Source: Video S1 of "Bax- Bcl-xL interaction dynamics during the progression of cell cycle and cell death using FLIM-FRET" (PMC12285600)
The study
The authors build stable U251-MG human glioblastoma lines carrying fluorescent Bax (pro-apoptotic), Bcl-xL (anti-apoptotic) or both, together with cell-cycle reporters, to follow these proteins in single living cells through the cell cycle and cell death.

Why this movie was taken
To follow cell-cycle progression in the line carrying ECFP-Bax without YFP-Bcl-xL. Cells stably express ECFP-Bax and mKO2-hCdt1(30/120), a FUCCI reporter of G1 and G1/S. No drug treatment is mentioned for this movie. Three panels, judged from the colours: left, ECFP-Bax (cyan); middle, mKO2-hCdt1 (red); right, both overlaid on a transmitted-light image. The printed clock runs from 0 to 48 h; 97 frames, so about 30 min apart. Scale bar 50 µm.

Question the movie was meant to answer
How do the cell-cycle reporter and ECFP-Bax signals behave in individual cells over two days, and what do the cells do during that time?

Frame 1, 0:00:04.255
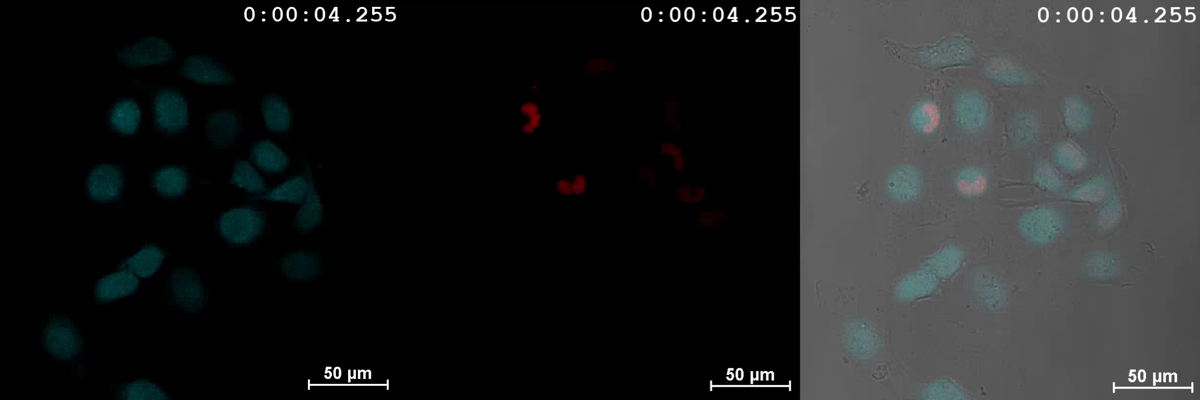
These U251-MG glioblastoma cells carry two reporters, one for the death machinery and one for the cell cycle. In healthy cells Bax is mostly inactive and soluble, held off mitochondria partly by Bcl-xL; when activated, it gathers on the outer mitochondrial membrane and permeabilises it, releasing cytochrome c. This line has ECFP-Bax but no YFP-Bcl-xL, so any restraint must come from the cells' own anti-apoptotic proteins. The mKO2-hCdt1 fragment builds up in the nucleus during G1, and SCF-Skp2 drives its destruction once S phase begins. The movie asks whether cells carrying extra Bax keep cycling for two days without an added drug.

The population starts out unsynchronised. Two cells have strong hCdt1 signal, so they are probably well into G1 or at G1/S; several others are faint and most are dark. Dark cells could be in S, G2 or M, or newly divided and yet to rebuild the reporter. In the two brightest cells hCdt1 fills a two-lobed or crescent-shaped part of the Bax-filled area, suggesting an indented nucleus or perhaps two nuclei. Bax is smooth and diffuse in nearly every cell, at varying levels, without obvious clusters, and I see no clear blebbing. Nothing here indicates that Bax has been activated.

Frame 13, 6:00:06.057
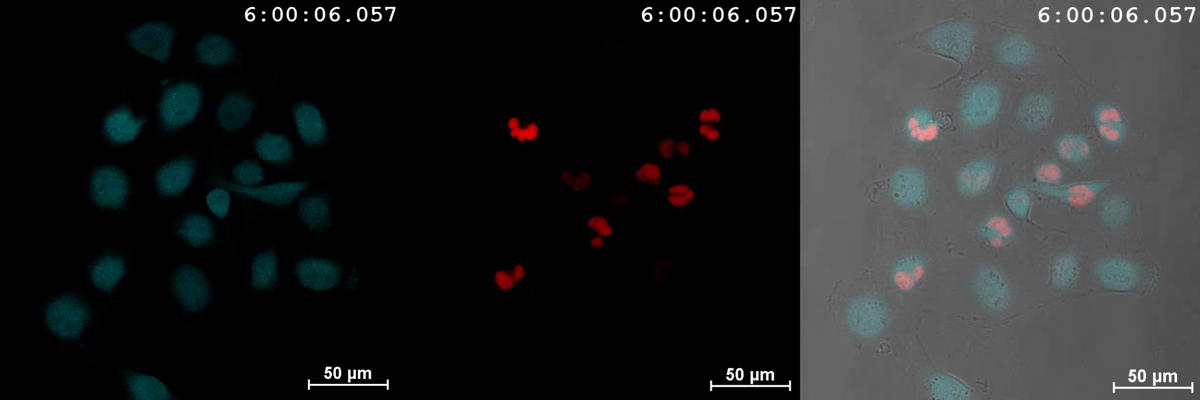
The cells are cycling normally despite the extra Bax, and the dark cells of the first frame now prove to be a mixture. One large hCdt1-negative cell rounds up by 2 h, is cleaved in two by 2:30, and its two daughters have separated by 4 h, so it was in late G2 or entering mitosis. The ragged edges of its newborn daughters are probably cortical blebbing at cytokinesis rather than apoptosis, since they smooth out within an hour. Both daughters show only a faint trace of hCdt1 at 6 h.

The touching dark pair were probably sisters just out of mitosis: they part, then switch hCdt1 on together from about 1 h and rise steadily until bright by 6 h, as expected for G1. Several cells that were faint at the start brighten as well, so much of the population is moving through G1. Many of these nuclei look lobed, so this shape may be common in the line.

One of the two initially brightest cells loses hCdt1 over several hours, as do two faint cells at the top and right, consistent with SCF-Skp2 destroying it at S-phase entry; the other bright cell keeps it. Bax remains diffuse throughout, including during division.

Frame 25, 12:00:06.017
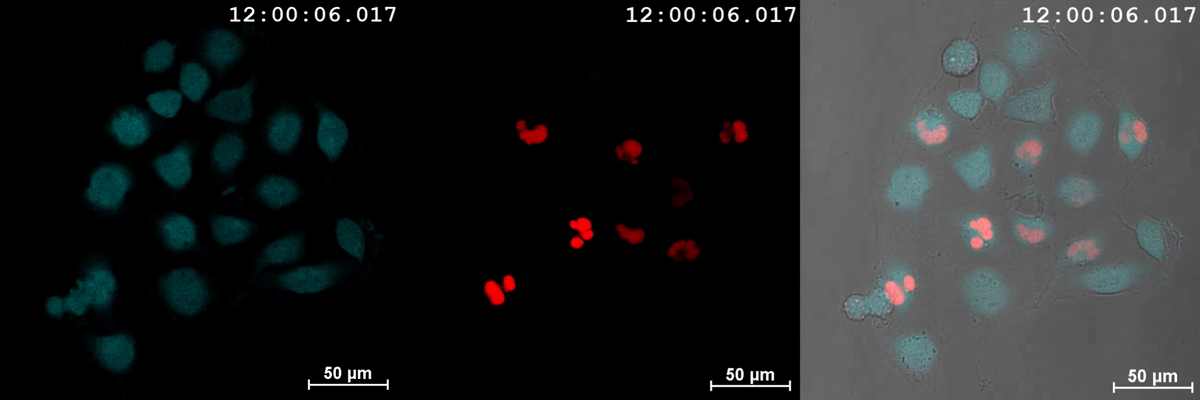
The population keeps cycling, with cells entering S phase and mitosis side by side. Three cells lose hCdt1 in turn: one is dark by about 8 h, a second by about 10 h, and the third fades from about 9 h to a trace now. This gradual loss fits SCF-Skp2 destroying the reporter at S-phase entry.

One hCdt1-dark cell rounds up by 10 h and has two daughters by 11 h, which are already flattening apart. Another is round by 10:30 and is now elongated and heavily blebbed; given the earlier division, this is probably cytokinesis, though the next hours must exclude death. A third has just rounded up.

Two cells with only a trace of hCdt1 at 6 h, probably the daughters from the 2:30 division, build it up steadily as they move into G1. Two other G1 cells brighten further, their nuclei resolving into separate bodies. These persist in intact cells, so they suggest multilobed nuclei or micronuclei, perhaps from faulty chromosome segregation, rather than apoptotic fragmentation. Bax shows no clear clustering.

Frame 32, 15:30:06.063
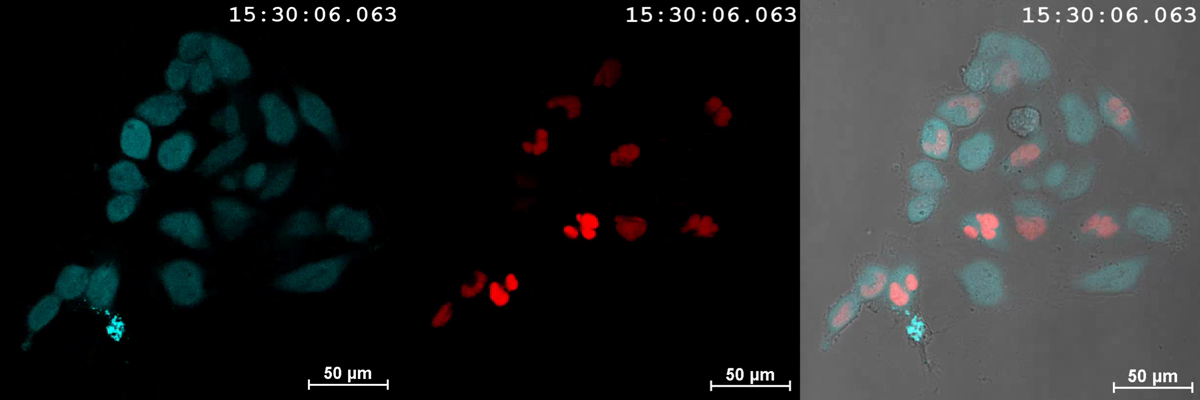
One cell now breaks from the pattern: Bax gathers into intense clusters as the cell collapses, without any added drug. Its Bax was diffuse at 12:30, looked ragged and granular at 13 h, and was condensed by 13:30 in a shrunken body that then shows thin retraction processes. The speed and clustering fit Bax activation on mitochondria followed by apoptosis, though no mitochondrial marker proves the location and shrinkage also concentrates signal. The cell was hCdt1-dark, so probably outside established G1; its trigger is unknown.

Its neighbours keep dividing with diffuse Bax. The heavily blebbed cell was indeed in cytokinesis: its two daughters spread and build up hCdt1 from about 12:30. The 11 h daughters also switch it on, about an hour after division, so the reporter can return very early in G1. Two more cells divide by about 14:30, and another contracts at 14 h and has been round since 14:30, probably in mitosis. One faint hCdt1 cell goes dark, consistent with S-phase entry.

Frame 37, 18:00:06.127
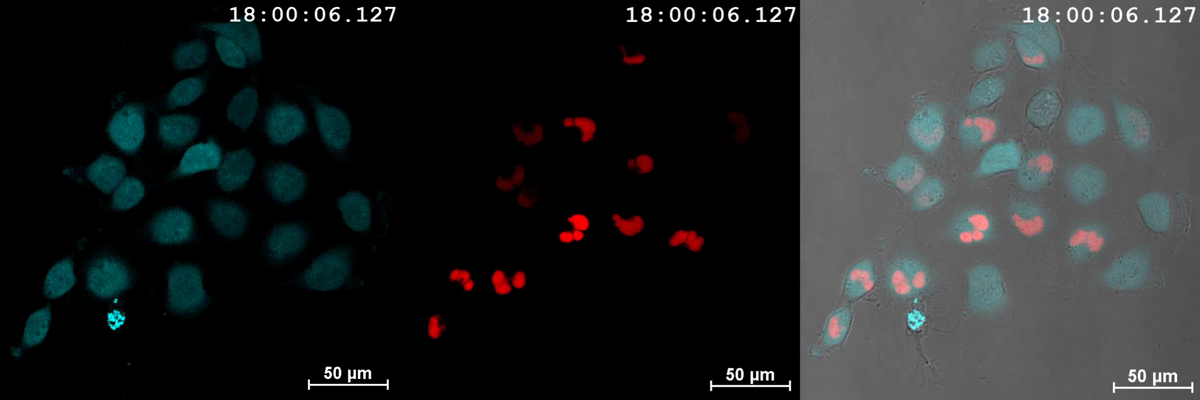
The survivors continue through the cycle beside the dead cell, whose Bax stays locked in clusters in the shrunken body with no recovery. That persistence fits an irreversible death rather than transient Bax clustering, and neighbouring cells, even the nearest, keep diffuse Bax, so death has not visibly spread.

Several cells, including the three beside the corpse and the one at the top, retain or build up hCdt1, as expected in G1. A left-hand pair, probably the daughters born at about 14:30, also switches it on. In contrast, an outer cell and the Bax-rich cell on the left lose the signal gradually, probably through SCF-Skp2 destruction at S-phase entry. Crescent and lobed nuclei persist in cells with no other sign of death.

The cell rounded since 14:30 stays round until about 17:30, then elongates without a visible division. If it was in mitosis, it was probably delayed and may be slipping out undivided; if it had not passed prophase, it may be returning to G2. A central hCdt1-dark cell contracts as its Bax brightens but stays diffuse; thickening could explain this.

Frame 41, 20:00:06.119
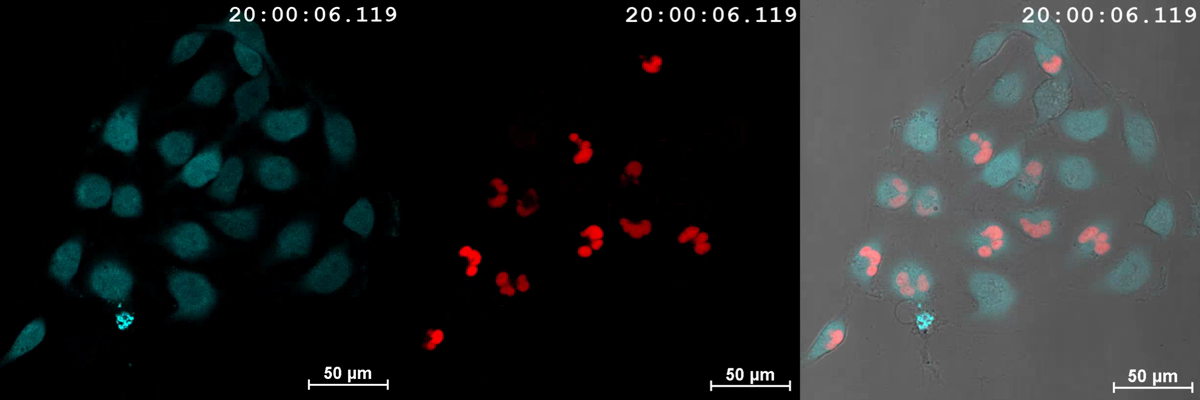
The population is in a quiet interphase stretch, with cells moving through G1 and into S phase but none visibly dividing. The Bax-rich cell on the left and the outer cell on the right finish losing hCdt1 over about two hours, which supports SCF-Skp2 destruction at S-phase entry. The cell beside the corpse now begins to dim too, perhaps starting the same step, though nuclear movement out of focus could contribute. In contrast, the left-edge pair and the top cell gain signal, as expected while G1 cells accumulate the reporter.

One G1 nucleus bends and stretches into lobes that seem joined by a thin neck, favouring a connected, multilobed nucleus over entirely separate micronuclei in that cell.

The central cell that had contracted survives: its Bax stays diffuse and is less concentrated, which fits a reversible shape change. The dead cell keeps its Bax clusters, and no neighbour follows it. No hCdt1-dark cell switches the reporter on, so mitotic slippage remains unproven.

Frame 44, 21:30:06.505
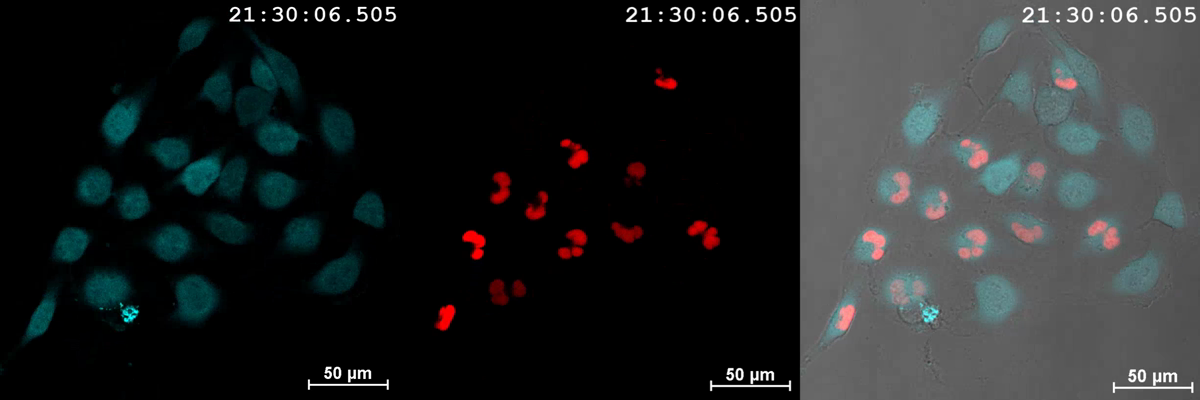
The cells remain in interphase, with G1 build-up and S-phase entry running side by side and no division visible. The left pair keeps accumulating hCdt1 in both cells, so they are probably moving through G1 roughly together. The cell beside the corpse dims steadily at every frame while its nuclear lobes stay well defined, which makes focus drift less likely and favours SCF-Skp2 destruction as S phase begins. A central G1 cell with a three-part nucleus now starts to dim too, perhaps taking the same step. Within each of these two cells the lobes fade together, as expected if all its nuclear parts respond to one cell-cycle state.

The dead cell keeps its Bax clusters. A clear, round, Bax-poor bubble beside it may be a swollen membrane bleb as the corpse breaks down, though its origin is uncertain. Bax remains diffuse in the intact cells, including the corpse's nearest neighbour, so the death stays isolated.

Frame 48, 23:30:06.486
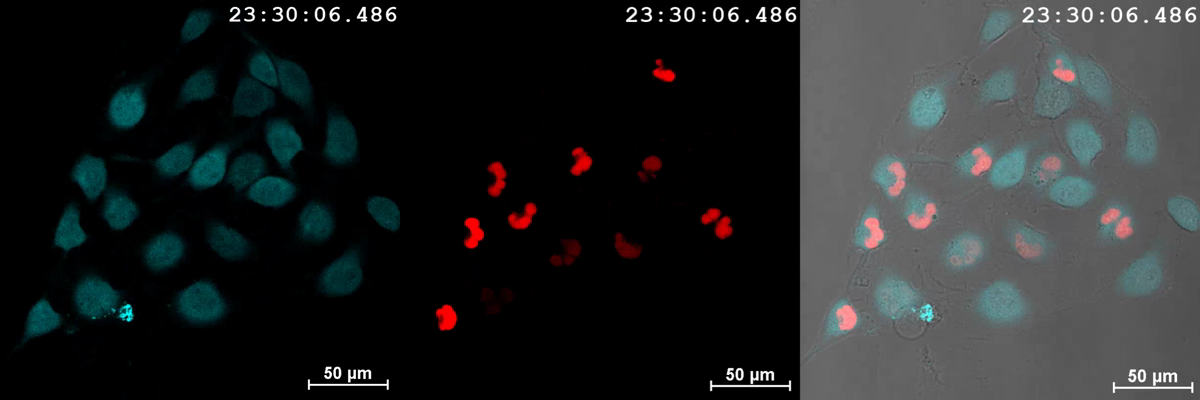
Cells are leaving G1 one by one, and the two fading nuclei now make a stronger case for S-phase entry. The cell beside the corpse, dimming since about 20 h, is almost dark, and the central cell with the three-part nucleus follows an hour or two behind. A crescent-nucleus cell to its right fades more modestly. The left-edge pair and several other G1 cells hold or gain signal meanwhile, so general bleaching cannot explain the loss. This reporter fragment lacks the PIP degron that drives rapid Cdt1 destruction at replication forks; reliance on slower SCF-Skp2 turnover probably explains the hours-long decline.

In one G1 cell, an outlying nuclear lobe draws back against the main body by 22:30, again favouring a flexible, connected nucleus. The lowest left cell's nucleus also becomes rounder as its elongated body shortens, without division.

No cell visibly divides or newly dies. Bax stays diffuse in the intact cells, including the corpse's neighbour as it leaves G1, and clustered only in the corpse and a few specks beside it, probably debris.

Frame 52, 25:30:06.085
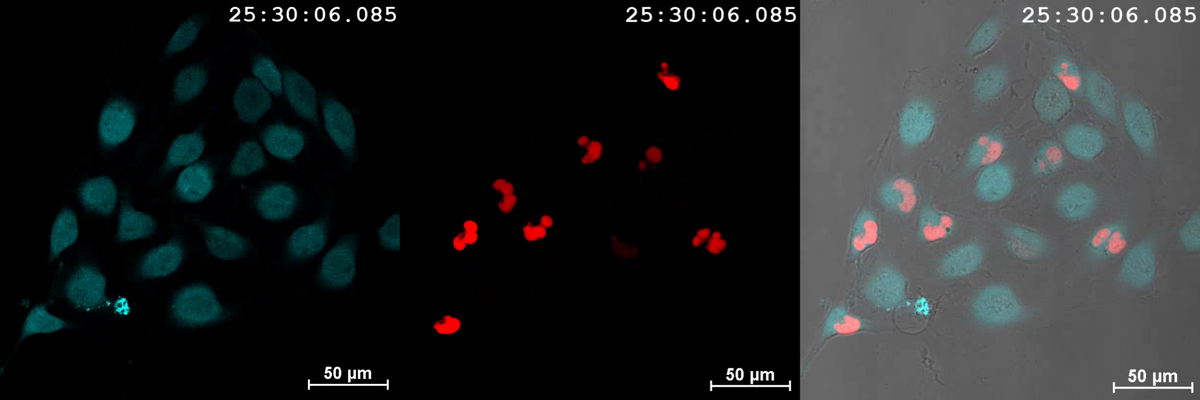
The cells keep leaving G1 one after another, and the handover to S phase now moves to new cells. The corpse's neighbour and the central cell with the three-part nucleus are both essentially hCdt1-dark by about 24:30, and the crescent-nucleus cell fades to a trace by 25:30, so its modest dimming was probably also the start of S-phase entry. A central G1 cell loses about a fifth of its hCdt1 from 23:30 to 25:30, perhaps starting the same SCF-Skp2-driven loss. The uppermost of the left-hand G1 cells looks a little paler, but its nucleus has also spread and its total signal has barely changed. The two G1 cells at the left edge stay intense, which again argues against bleaching.

In that paler left-hand cell, a cleft divides the nucleus at 24–25 h, but both halves keep similar brightness and look joined again by 25:30, favouring one deformable, lobed nucleus.

No cell visibly divides or newly dies. Bax remains diffuse in intact cells, so hCdt1 loss here is not accompanied by visible Bax clustering.

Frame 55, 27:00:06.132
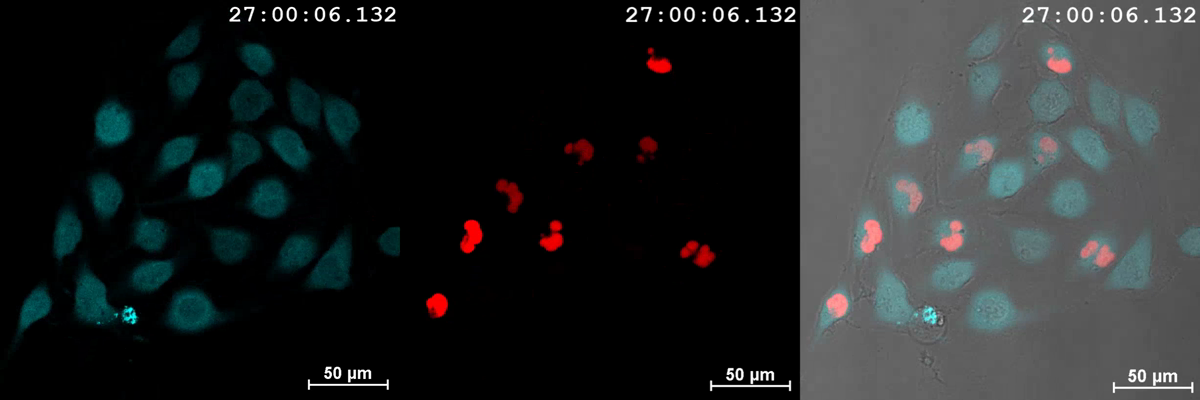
The G1 population keeps shrinking as more cells make the transition to S phase. The crescent-nucleus cell goes from a trace of hCdt1 to essentially dark. The uppermost of the left-hand G1 cells and the central G1 cell beside it dim further at each time point, making S-phase entry with SCF-Skp2-driven loss more convincing in both. The two left-edge cells and the top cell remain intense.

The lowest left cell's nucleus, flattened with a notch at 25:30, fills out again by 26:30 as its body lengthens, fitting a soft nucleus reshaped by cell movement.

No division has been noted since about 14:30, although several cells lost hCdt1 by 6–10 h. They may have a long S/G2, or be delayed by stress or imaging light; this reporter cannot distinguish S from G2.

Bax stays diffuse in the intact cells. The corpse keeps its clusters and now overlaps the clear bubble, whose interior looks more granular, probably from continuing breakdown.

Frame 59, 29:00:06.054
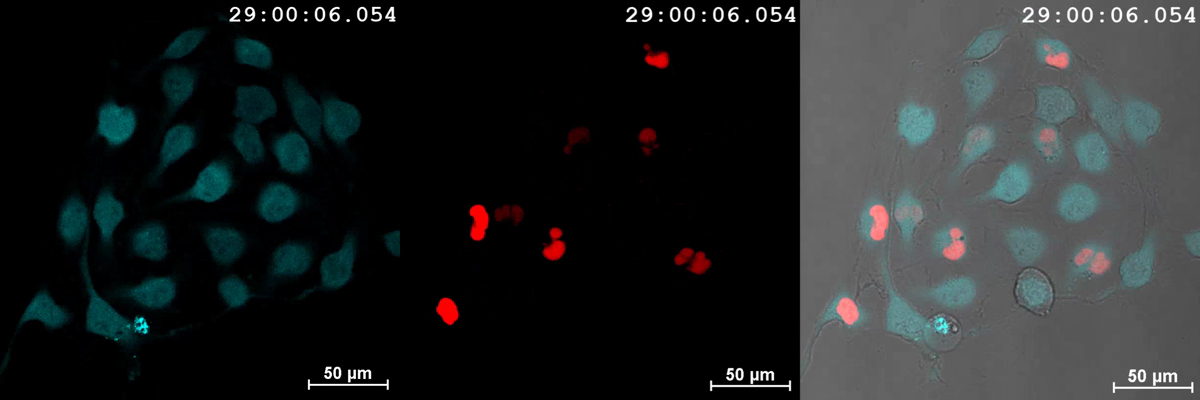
Mitosis appears to be resuming after more than twelve hours without a visible division. The large hCdt1-dark cell to the right of the corpse, still spread at 27:30, pulls in by 28 h and is a refractile sphere by 28:30. Its Bax stays diffuse and it shows no blebbing, so mitotic rounding is more likely than apoptosis, but it has not divided yet. Because it was hCdt1-dark beforehand, it probably came from G2. At least one dark cell was therefore progressing, which weakens the idea of a population-wide block before mitosis.

The uppermost left-hand G1 cell and the central one fade to traces, completing the probable S-phase entry described earlier. The right-hand G1 cell with the multilobed nucleus now dims modestly, perhaps starting it. The two left-edge cells stay intense.

The corpse's neighbour sends a long, thin process upward between the left-hand cells. It remains motile with diffuse Bax, despite touching dead material whose Bax stays clustered.

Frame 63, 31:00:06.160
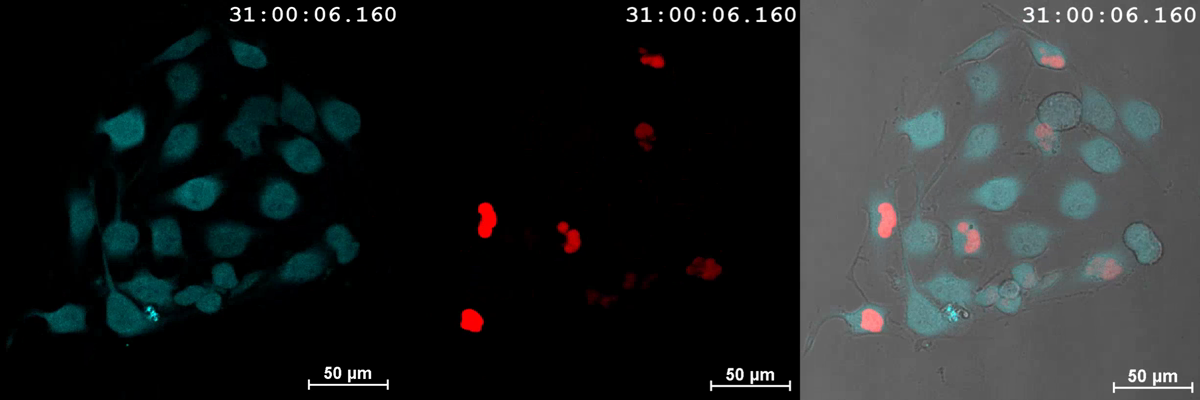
Mitosis has resumed, and one division looks abnormal. The cell that rounded at 28:30 breaks up by 29:30 into a cluster of at least three rounded bodies, rather than a clean pair. They loosen and flatten, a fourth thin, Bax-poor body draws out beside them, and four faint hCdt1 patches are resolved by 31 h, as expected for nuclei entering G1. Surviving nuclei and diffuse Bax argue against apoptotic fragmentation, so this was probably a multipolar mitosis, perhaps from extra centrosomes. Such errors could also help explain the line's lobed nuclei, although no spindle is visible.

A right-edge cell rounds by 30 h and is pinched into two lobes by 31 h, fitting ordinary cytokinesis. A large dark cell near the top also begins to round from about 29:30, probably entering mitosis. It is the same cell that rounded from 14:30 to 17:30 without dividing. It showed no hCdt1 in between, so if it carries the reporter, a return to G2 fits that episode better than slippage into G1. This clustering further weakens the idea of a lasting block.

The two fading G1 cells go dark, while the right-hand multilobed G1 cell dims further. Bax clusters remain confined to the corpse, whose neighbouring bubble has shrunk.

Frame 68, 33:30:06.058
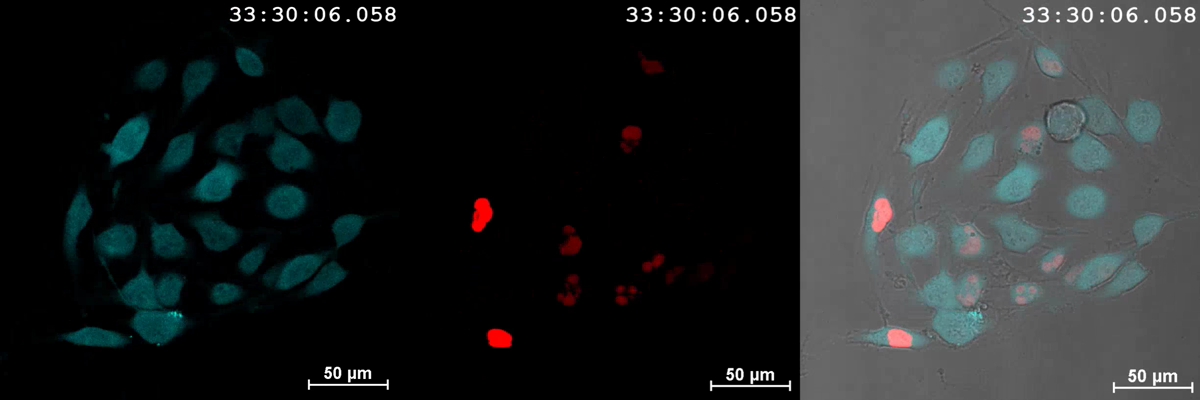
The abnormal division has produced four living daughters, which makes multipolar mitosis more convincing. They separate and all build up hCdt1 as they enter G1. Two nuclei contain several bodies each, a third is two-lobed, and the fourth is a single thin nucleus in a Bax-poor cell that slides along the fading right-hand G1 cell. That fits chromosomes shared unevenly between several poles, then enclosed as lobes or micronuclei. It directly links a faulty division to the nuclear shapes seen throughout this line. Bax stays diffuse in all four, so the error has not visibly triggered death so far.

The right-edge cell completes an ordinary division by 31:30, and its two daughters spread apart, still essentially hCdt1-dark. The large cell near the top stays round, now for about four hours, without dividing. It may be held by the spindle checkpoint, but its fate is open.

The right-hand multilobed G1 cell fades to a trace, and the central one dims across all its lobes, probably through S-phase entry. Both left-edge cells remain intense. The corpse's Bax clusters shrink to less than half the area they had at 29 h, against its moving neighbour, perhaps through dispersal or engulfment.

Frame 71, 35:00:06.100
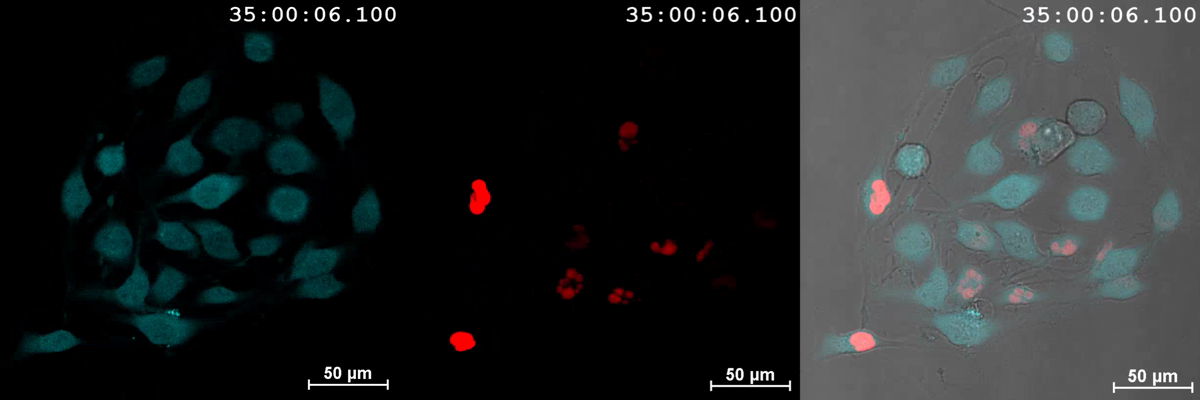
Mitotic entry is now gathering pace, and the cell that has been round near the top since 29:30 is finally changing state. It stays round until 34:30, then becomes angular and flatter by 35 h, with no resolved pair of daughters. After more than five hours held round, it may be slipping out of mitosis or dividing abnormally; early death is also possible, though its Bax looks unclustered. Its immediate neighbour pulls in and becomes a sphere by 35 h. The dark, Bax-rich cell at upper left also narrows, then rounds up over about an hour. Diffuse Bax and no obvious blebbing favour mitotic rounding in both.

Earlier divisions are feeding G1: two right-edge cells, probably the daughters from 31:30, switch on faint hCdt1, and a multipolar daughter brightens. Meanwhile the top cell goes dark and a central cell fades to a trace, consistent with S-phase entry. The two left-edge cells remain intensely hCdt1-positive, suggesting a prolonged G1, perhaps an arrest. Clustered Bax remains confined to the corpse's dwindling remnants.

